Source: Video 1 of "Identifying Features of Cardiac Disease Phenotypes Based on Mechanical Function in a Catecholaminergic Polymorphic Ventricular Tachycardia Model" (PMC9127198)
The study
The authors compare the mechanical function of cardiomyocytes made from human iPSCs of a patient with CPVT (RyR2-H2464D mutation) and of his mother, a healthy control without the mutation. Cells grow on soft PDMS (10, 30 or 50 kPa) printed with Matrigel in a chevron pattern: 30 µm lanes, roughly vertical, joined by bridges at 15°. Areas between lanes are not printed.

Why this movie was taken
It is an example of the raw videos used to measure motion by digital image correlation, which tracks the natural contrast of the cells. It shows control cells on 10 kPa PDMS, without pacing or drug. Single panel, unlabelled cells, transmitted light (called both bright field and phase contrast), 10x objective, 37°C. Videos were acquired at about 11 frames per second, on days 3 to 15 after seeding; the day of this one is not given. Scale bar 100 µm.

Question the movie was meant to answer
How do the cells and the pattern move over time, in what direction, and how is any motion distributed across the field?

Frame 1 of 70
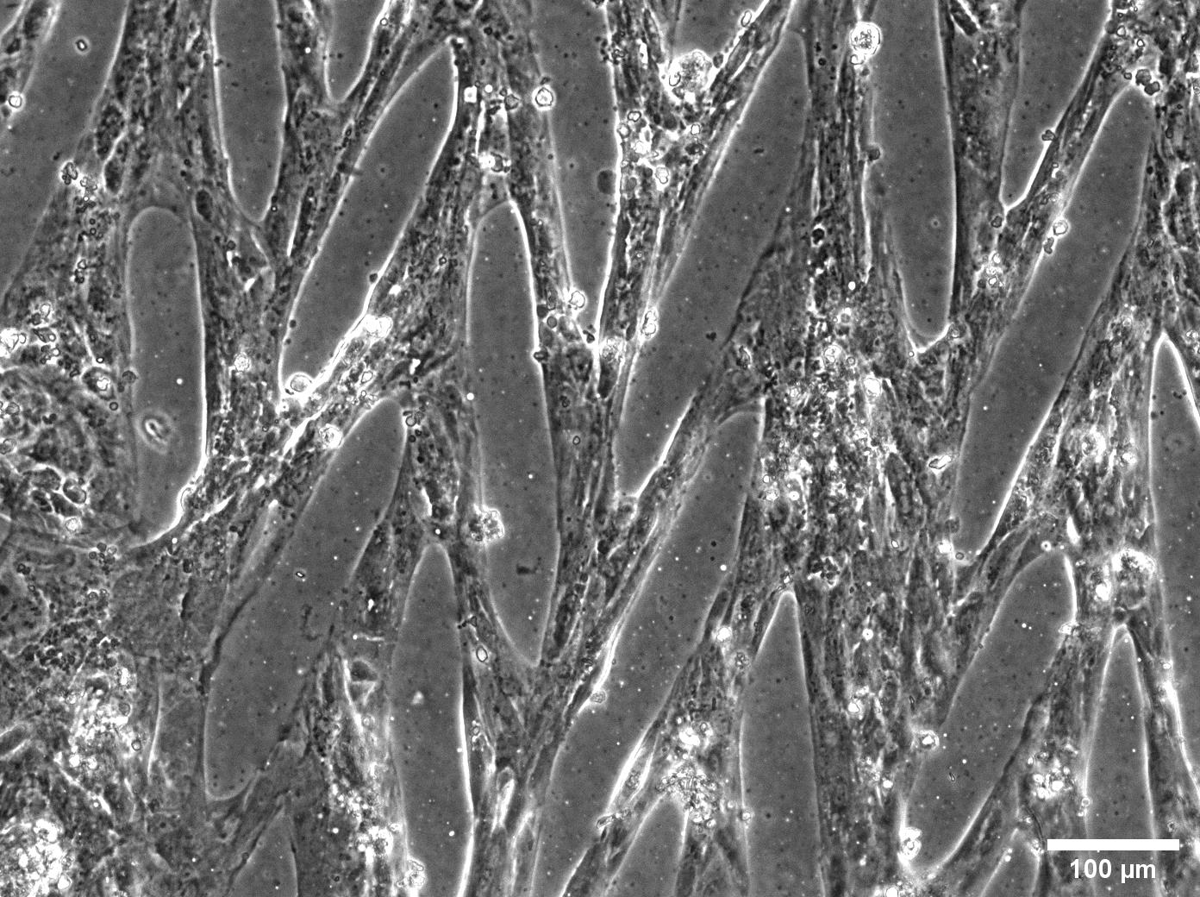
These are cardiomyocytes made from the healthy mother's iPSCs, coupled into a branching sheet on soft, 10 kPa PDMS. In such cells, an action potential opens L-type calcium channels; the entering calcium triggers RyR2 to release more from the sarcoplasmic reticulum, and myosin pulls on actin until SERCA and the sodium-calcium exchanger clear the calcium. Gap junctions spread excitation, while cell-cell junctions and adhesions to Matrigel pass force to neighbours and to the gel. CPVT mutations disturb the RyR2 step, so these control cells supply the reference motion. With no pacing, any beat must start within the culture itself.

The cells have joined into a continuous network: they fill lanes and bridges and lie mostly along them, leaving elongated islands of bare PDMS. That alignment should direct shortening mainly along the lanes. The rounded ends of many islands suggest that cells span the corners under tension. Toward the lower left, cells have spread beyond the pattern and lie in less ordered directions, so force there may be less uniform. Bright, rounded cells or dead remnants sit on the network and could be carried passively by it.

One frame cannot show whether the tissue is relaxed or contracted; the coming displacements must settle that.

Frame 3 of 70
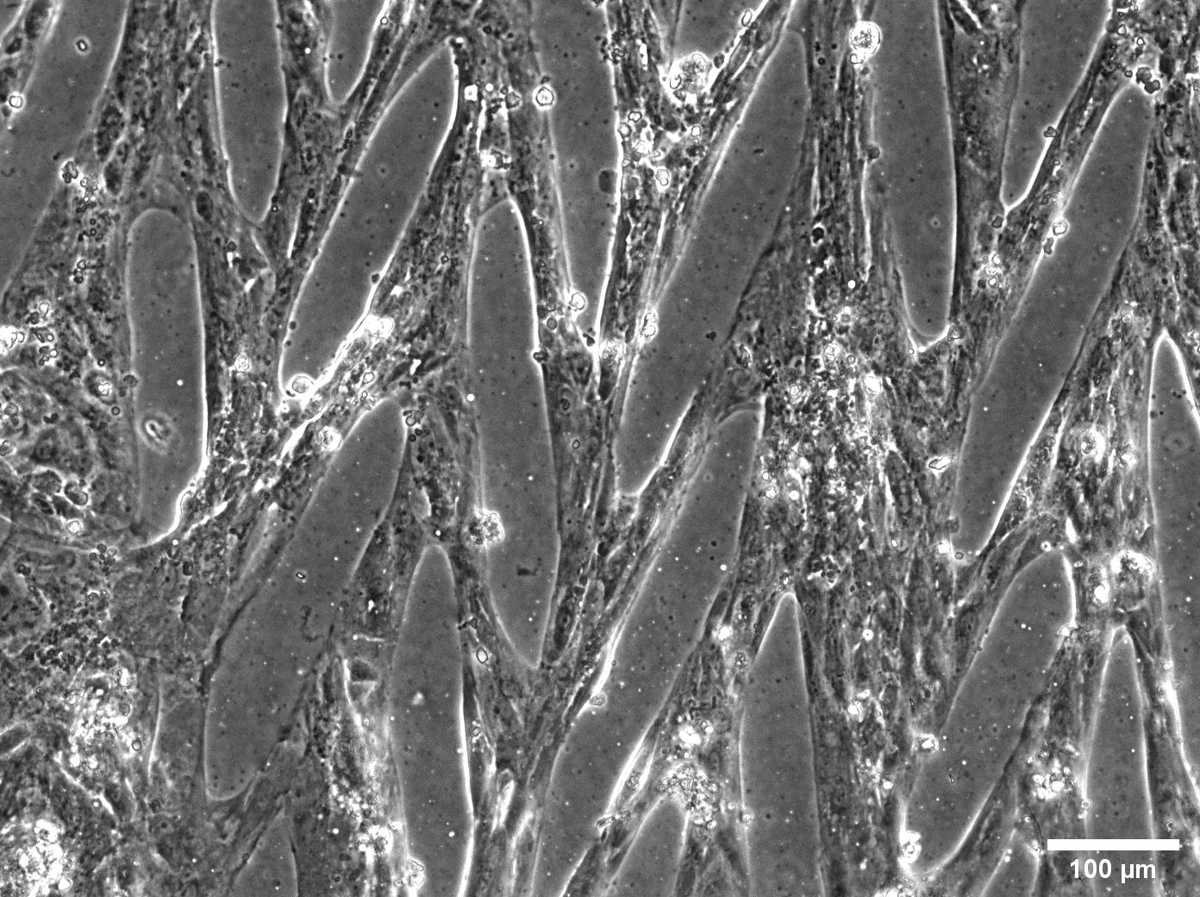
The network is most likely relaxing from a contraction that began before the movie. Over roughly 0.2 seconds, tissue across the whole field slides 1–3 µm and slows from frame to frame, as recoil does when it runs out. The corner below the left-hand island moves about 2 µm away from the top. The lane beyond the diagonal island's upper half moves nearly 3 µm the opposite way, and two right-hand lanes flanking one island also slide in opposite directions. Stage drift would carry everything together, so these opposed movements along the lanes must come from the cells, with the islands nearly keeping their shapes.

Decelerating motion in many lanes at once fits stretched gel and neighbouring cells pulling tissue back as crossbridges detach; a contraction just starting should speed up instead. SERCA and the sodium-calcium exchanger are presumably lowering cytosolic calcium. In control iPSC cardiomyocyte monolayers, excitation travels at about 9–11 cm/s [PMC7844414] and would cross this field of about 0.9 mm in roughly 10 milliseconds, so lanes should also beat almost together.

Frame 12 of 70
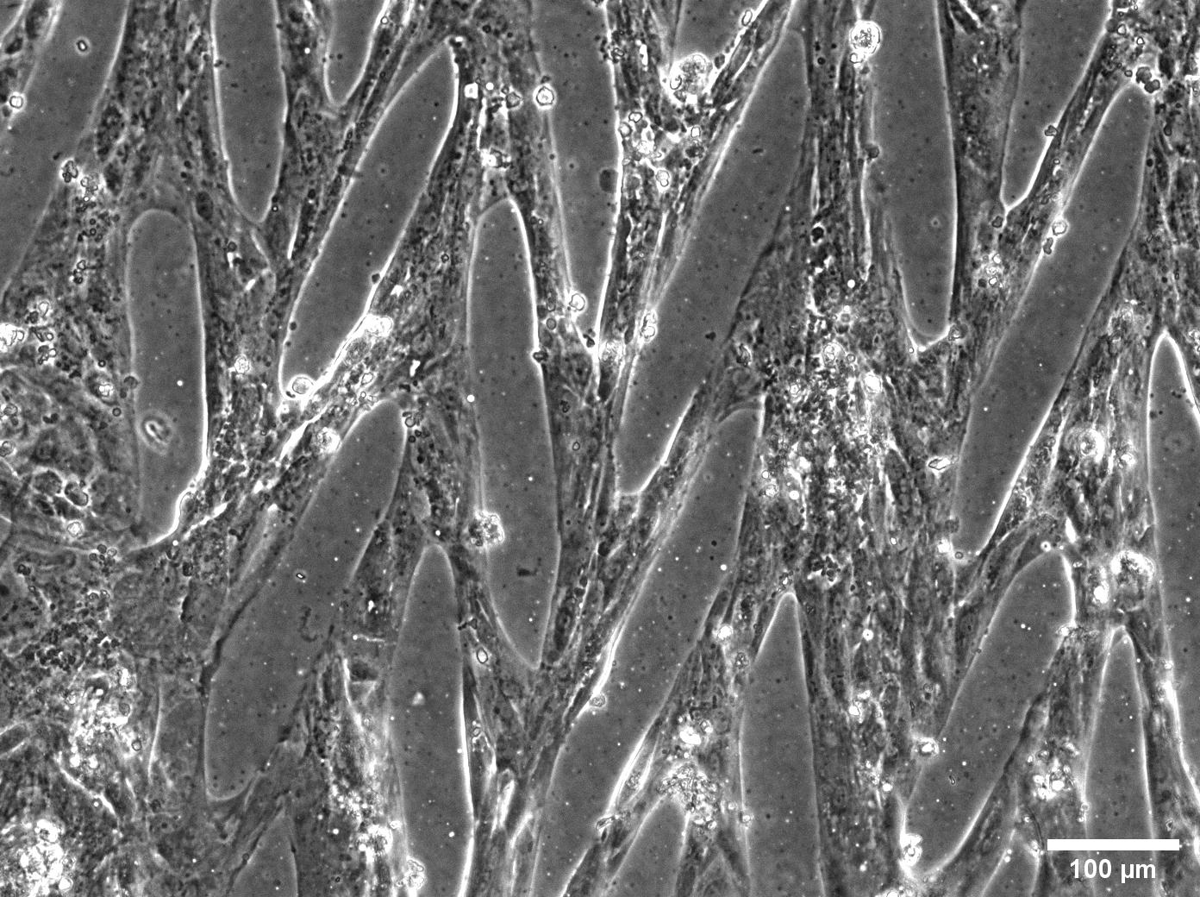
The network finishes settling and then becomes mechanically quiet. The last of the recoil, under 1 µm in most lanes but up to nearly 3 µm in the slowest, fades within the first few frames. For roughly the last half second the lanes, the tissue spanning the island tips and the attached round cells hold their positions to within about 0.1 µm. The broad band of aligned cells between the right-hand islands and the disordered patch are equally still. A twitch in iPSC cardiomyocytes typically lasts several tenths of a second, so a full beat should not have slipped through.

This smooth decay to a fixed position, with no new pull, strengthens the reading that the earlier motion was the end of a relaxation.

The cells are probably in diastole, with SERCA and the sodium-calcium exchanger keeping cytosolic calcium low while resting tension holds the sheet's shape. Unpaced cultures often pause for a second or more between beats, so this quiet does not show that the tissue cannot contract.

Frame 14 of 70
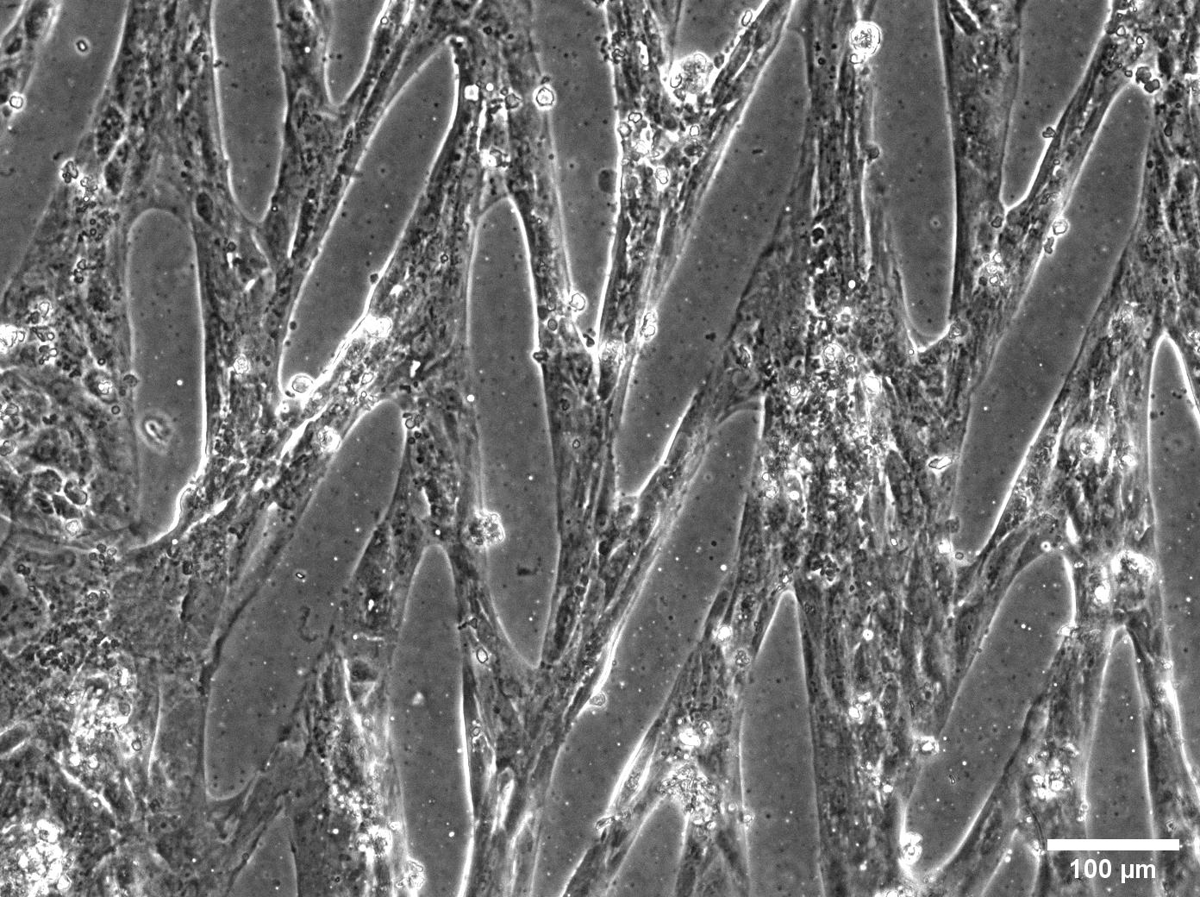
The cells are starting to contract, and they do so across the whole field. They are still through frame 13; by frame 14, one frame or about 0.09 seconds later, about nine tenths of the tissue that can be seen to pull in this beat has begun to move. The corner below the left-hand island and the disordered patch shift about 1 µm toward the top. The lane beside the diagonal island's upper half shifts about as far the opposite way. In the right-hand lanes, tissue on either side of one island already slides 1.5–2 µm in opposite directions. Bare PDMS moves only about 0.2 µm, so this is not stage drift.

Such a near-simultaneous start fits gap junctions spreading an action potential faster than these frames can follow. RyR2 would be releasing calcium, and crossbridges would have begun loading cell-cell junctions and the gel. Most of the motion already runs along the lanes, but its sense differs from lane to lane, as expected when aligned cells draw tissue toward several local centres. Further displacement followed by recoil would confirm a beat.

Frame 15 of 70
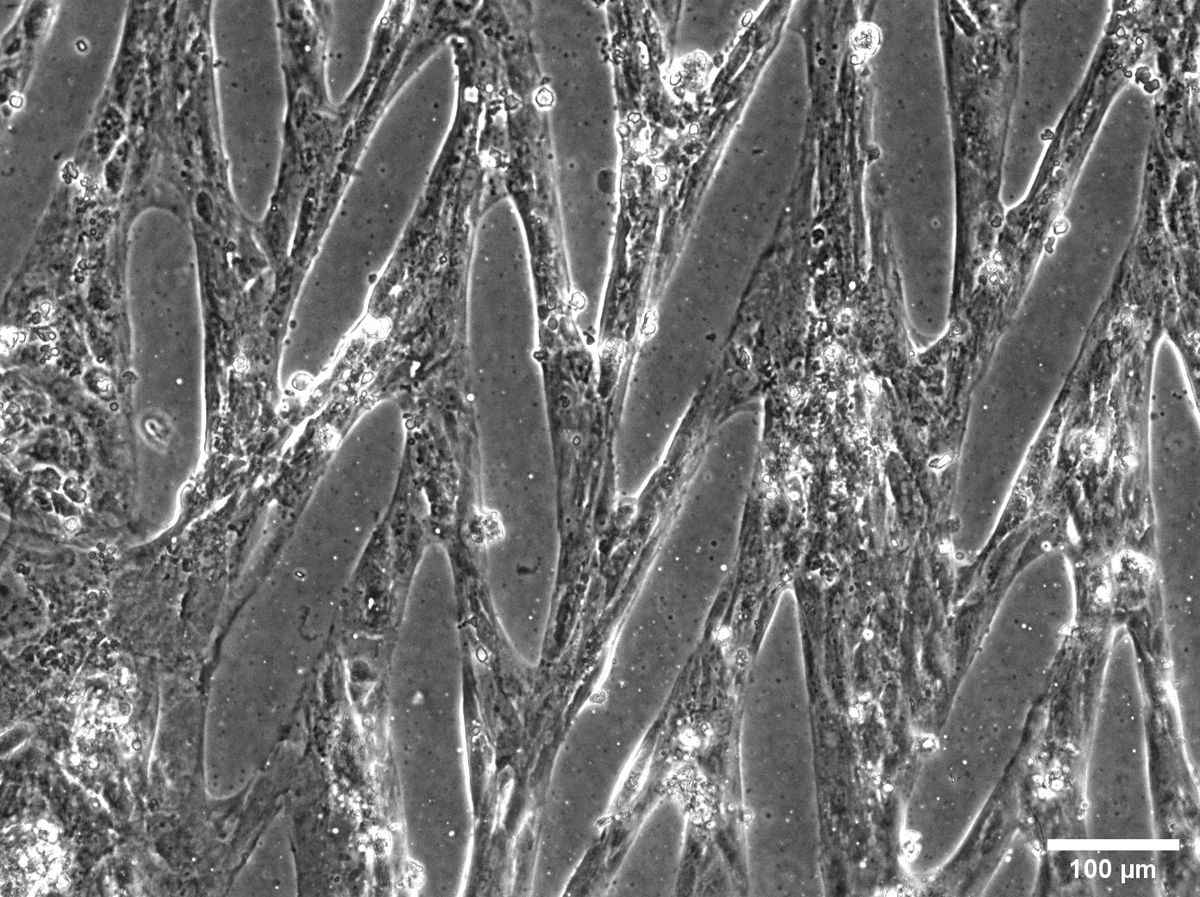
The cells now enter the shortening phase of a beat: in one frame, about 0.09 seconds, the mean displacement across the tissue more than doubles to about 1.2 µm. In the left part of the network, the corner below the left-hand island, the disordered patch and the round cell at the neighbouring island's tip lie about 2–3 µm toward the top of their resting positions. Higher up, the lane beside the diagonal island has moved about 3 µm the opposite way. The two groups converge, which fits shortening of aligned cells and excludes stage drift.

The right-hand lanes shorten just as strongly. Tissue on one side of an island has moved about 3.5 µm toward the bottom, and on its other side about 4 µm toward the top. The average displacement is nearly equal in the left, middle and right thirds, so excitation has probably reached all of them.

RyR2-released calcium is presumably recruiting more crossbridges. Bare PDMS moves less than the cells, about 0.4 µm on average, probably because adhesions drag the soft gel with them. Recoil is still needed to complete the twitch.

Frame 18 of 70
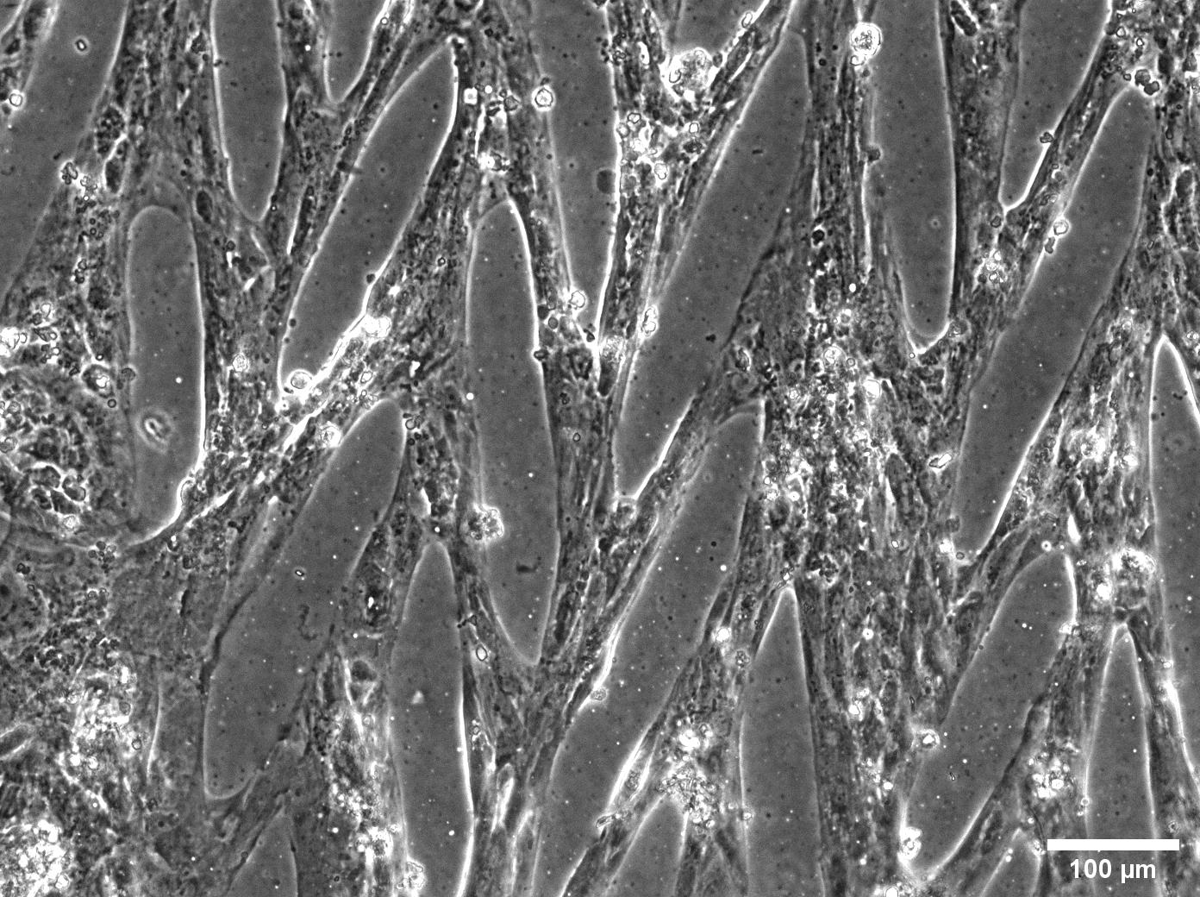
The cells keep shortening but ever more slowly, and by frame 18 the twitch is essentially at its peak. The corner below the left-hand island goes from about 3 to 5 µm toward the top, the disordered patch's lower part reaches about 4 µm and the neighbouring island-tip cell about 3.5 µm. The opposing lane higher up reaches about 6 µm. The last frame adds only about 5% to the average displacement. This deceleration suggests that crossbridge force is coming into balance with the stretched gel, adhesions and neighbouring tissue. Calcium may already be falling as SERCA pumps it back, because force in cardiomyocytes outlasts the calcium peak.

The right-hand lanes peak with the left. Tissue beyond one right-hand island has slid about 6.5 µm toward the bottom, while tissue on its near side has slid about 5 µm toward the top. Motion is therefore patchy but spread over the whole field: strongly moving stretches of lane alternate with quiet ones, which may be points where opposite pulls meet. Without a return, a lasting shift is not excluded.

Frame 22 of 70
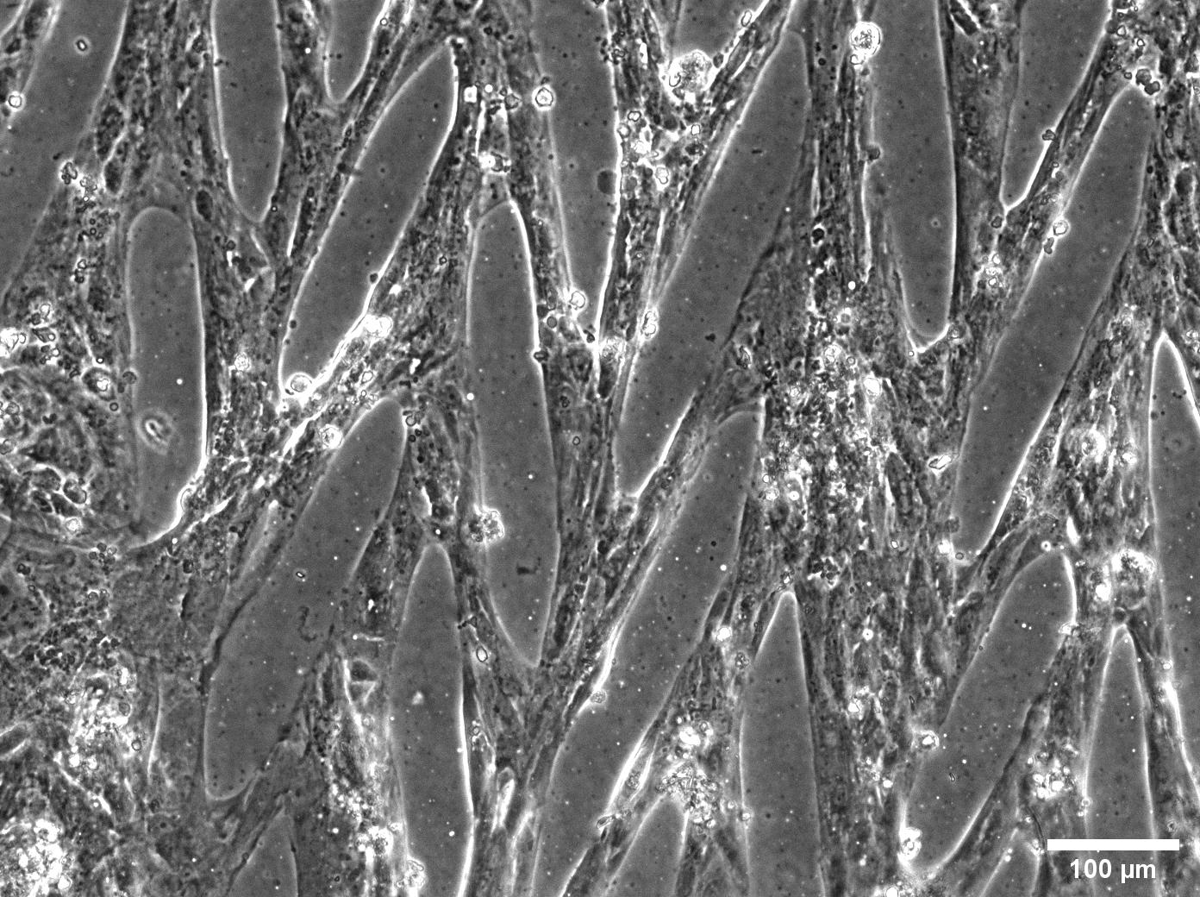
The network is now relaxing, and this recoil makes a twitch far more convincing than a lasting shift. After a plateau around frames 18 to 19, the average displacement drops to a little over half its peak by frame 22. The corner below the left-hand island returns by about 3 µm, and the disordered patch's lower part and the round cell at the neighbouring island's tip by about 2 µm each. The right-hand lanes recoil too, by roughly 2.5–3 µm, each back along its own opposite path.

The return is slower than the onset. It is also staggered: the corner and the island-tip cell move back together, but tissue just below that tip keeps about three quarters of its displacement while the corner has lost more than half. Probably SERCA and the sodium-calcium exchanger are lowering cytosolic calcium, so thin filaments switch off and crossbridges detach while the stretched gel, adhesions and neighbouring cells pull the tissue back. Uneven load or calcium removal could explain the stagger.

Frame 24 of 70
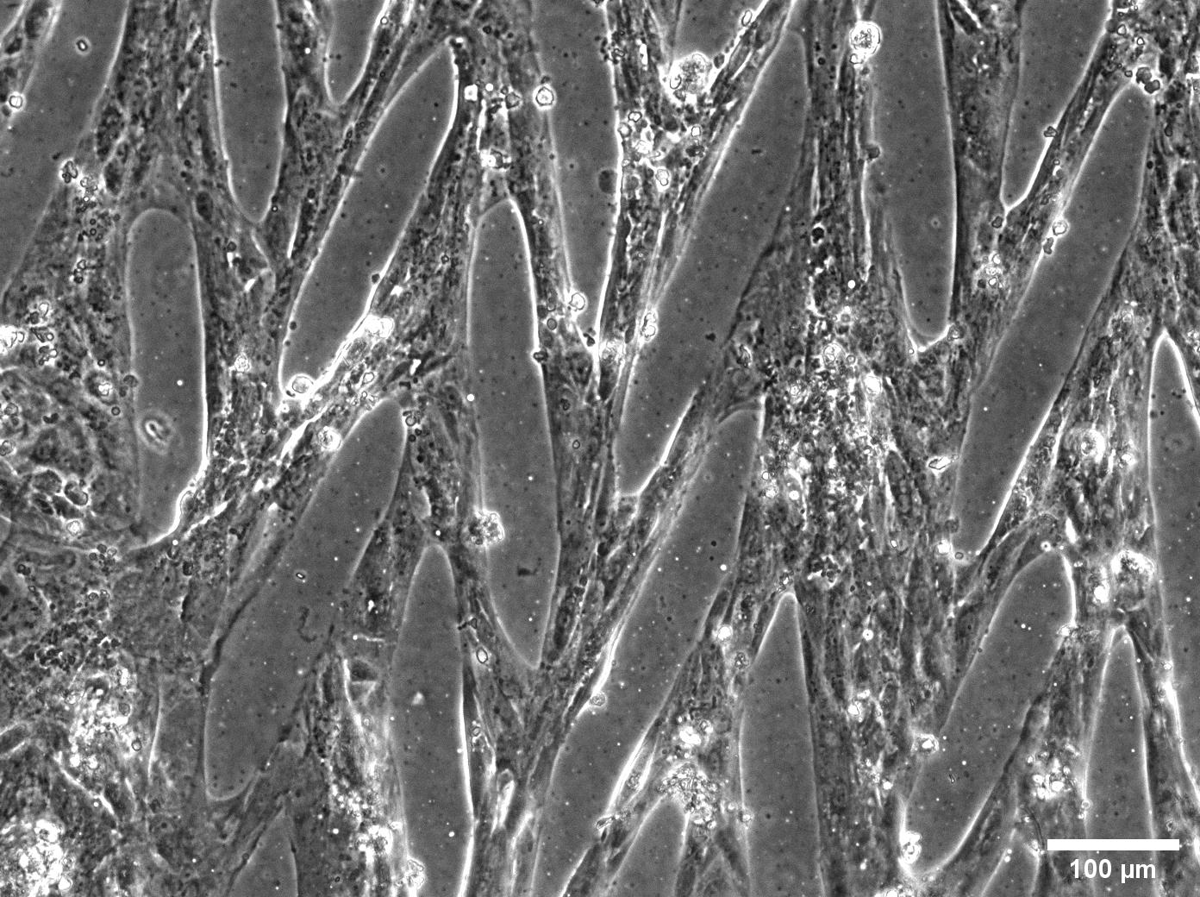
The network is nearing the end of its relaxation: over about 0.2 seconds the average displacement falls from a little over half to about a fifth of its peak. The corner below the left-hand island recoils another 1.7 µm or so, the island-tip cell about 1 µm, and the tissue just below that tip nearly 2 µm, still trailing. The right-hand lanes return by another 2–3 µm.

The recoil slows as it goes, as expected when few force-generating crossbridges remain and the stretched gel, adhesions and neighbouring cells have little elastic strain left to give. SERCA and the sodium-calcium exchanger have probably brought cytosolic calcium close to its diastolic level. From the first hint of shortening, the mechanical event has lasted roughly 0.9 seconds with a small tail still to come, plausible for a slow, unpaced twitch including its relaxation.

Both sides of the field are thus completing the same beat on nearly the same schedule, which favours a shared excitation over separate local pacemakers.

